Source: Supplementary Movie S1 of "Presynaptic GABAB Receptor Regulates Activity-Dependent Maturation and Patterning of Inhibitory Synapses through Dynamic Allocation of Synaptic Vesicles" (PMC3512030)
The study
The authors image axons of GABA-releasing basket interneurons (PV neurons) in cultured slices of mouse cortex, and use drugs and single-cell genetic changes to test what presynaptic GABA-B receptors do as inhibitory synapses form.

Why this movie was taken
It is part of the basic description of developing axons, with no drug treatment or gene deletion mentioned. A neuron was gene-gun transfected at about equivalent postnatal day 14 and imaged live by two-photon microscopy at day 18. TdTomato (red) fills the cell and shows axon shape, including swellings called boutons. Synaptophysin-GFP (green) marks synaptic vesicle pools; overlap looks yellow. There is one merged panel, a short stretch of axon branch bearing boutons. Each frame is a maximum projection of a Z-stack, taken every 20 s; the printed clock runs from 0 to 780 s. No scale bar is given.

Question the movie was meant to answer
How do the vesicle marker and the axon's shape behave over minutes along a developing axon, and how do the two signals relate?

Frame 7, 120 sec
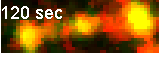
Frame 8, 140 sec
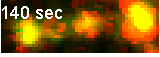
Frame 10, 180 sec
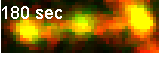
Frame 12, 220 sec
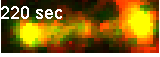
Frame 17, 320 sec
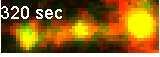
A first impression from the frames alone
Vesicle clusters form and vanish repeatedly at about the same place in the shaft. Seen: a compact synaptophysin-GFP cluster appears at 120-180, 280-320, 440-460, 560 and 660 s. Each disperses, usually within 20 s, while TdTomato often still marks that stretch (200, 340, 480 s). Known: mobile vesicle packets can pause at preferred axonal places, and inhibitory boutons can recur at fixed places over hours. Inference: a local scaffold, actin patch or contact briefly holds vesicles on a minute scale, so this may be a nascent bouton that keeps failing to stabilise. The background does not describe such repeated fill-and-empty cycles.

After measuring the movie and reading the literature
Vesicle clusters flicker at one axon spot
In one young inhibitory axon a cluster of neurotransmitter vesicles formed and vanished five times at one fixed spot between two swellings, which is just what the authors say in the movie caption and plot in Figure 1G.

Tests that could not be run come first. The full depth stack is not available, so local movement in depth is not excluded. No scaffold or postsynaptic marker is present, so whether the site is a nascent bouton is untested. There is one axon at 20 s resolution.

The observation is real. Between two boutons, synaptophysin-GFP gathers into a compact cluster in 5 of 5 reported episodes: 120-180, 280-320, 440-460, 560 and 660 s. In 4 of 5, more than half the local green signal is gone in the next 20 s frame; the first ends less sharply. After removing the permanent signal at each position, 13 of 14 strong peaks lie in one short stretch where even spread would put 24%. With the loosest threshold it is 20 of 29, and a faint peak often remains between episodes, so the site is not wholly emptied.

The first reading needs one correction. TdTomato tends to rise and fall with the cluster (Spearman 0.77), and dropped at the end of 4 of 5 episodes. Swelling is the simple reading, but bleed-through could give the same ratio at both sites.

Does the left bouton supply the vesicles? Left signal fell in 6 of 7 large rises of the middle site, but rose in only 4 of 7 large falls, and the correlation weakens to p=0.09 without the 560 s event. Exchange is therefore possible, not shown. Both sites were bright at 440-460 s and dim at 680-740 s, which speaks against one body sliding.

In a 1-min control movie one site faded and returned twice; four other candidates in two movies could not be tracked.

None of this is new. The movie's caption tells viewers to note a punctum that 'repeatedly appeared and disappeared in the middle site'. Figure 1G shows this segment's kymograph with the repeated hot spot and a scheme of the transient swelling. The authors call such spots 'recur puncta', count 17 of 288 in control axons, and propose that axons repeatedly test these sites. The nearest independent paper reports GABAergic boutons returning at specific places over hours (PMC3693093). The reader was right about what is seen, but it is the result the movie was published to show.

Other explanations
1. Depth or focus movement of this stretch, about 10%. The decisive test, the full Z-stack, cannot be run. For: red rises with green. Against: maximum projections; mid-site green is unrelated to the right bouton's centroid (p=0.35 and 0.91) or clipped area (p=0.65). Clipping makes the area test weak, and a local tilt is not excluded.
2. Packets stopping at chance places, about 5%. Against: 13 of 14 peaks in one short stretch. One axon only.
3. Bleed-through or merged display making red follow green, perhaps 25% as a part of the red change. The red/green slope is about the same at mid (0.56) and left (0.59) sites, which bleed-through would also give. It cannot remove the green events. No single-label control for this dye pair was found; Fig A1 (caption read, image not opened) is for CFP/YFP.
4. The whole left bouton sliding to and fro, about 5%. Against: both bright at 440-460 s, both dim at 680-740 s.

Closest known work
PMC3512030 (source, opened): same movie, same observation, same reading; nearest of all. PMC3693093 (opened, passages), nearest independent paper: about 20% of GABAergic boutons in hippocampal slices are not stable, appearing, disappearing and reappearing at specific axonal places; differs in hours not seconds, cell fill not vesicle marker. PMC2908741 (opened, passages): synaptophysin packets shared between boutons; differs in hippocampal neurons and not one repeatedly filled site. PMC7578807 and PMC3103415 (abstracts only): short actin-driven vesicle moves; vesicle and active zone carriers recruited to the same site. Left as new: nothing biological, only per-episode numbers for this segment.

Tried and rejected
Strong left-to-middle exchange: my first estimate (55%, from r -0.54 and no lower circular shift in 38) was cut because it leans on the 560 s event. Right-to-middle exchange: no relation (r 0.03). Conservation: total green ran from 302 to 500, so not shown, and saturation prevents a fair test. Switch counts in Movies 2 and 5 (26 of 74, 35 of 91 sites): rejected as rates, because of drift and neighbours. First run failed on greyscale frames. A 3-MAD threshold flagged only 440 and 560 s; a looser 1.5-MAD cut flags 120, 180, 300, 320, 440, 460, 500, 560 and 660 s, but not 280 s or 140-160 s.

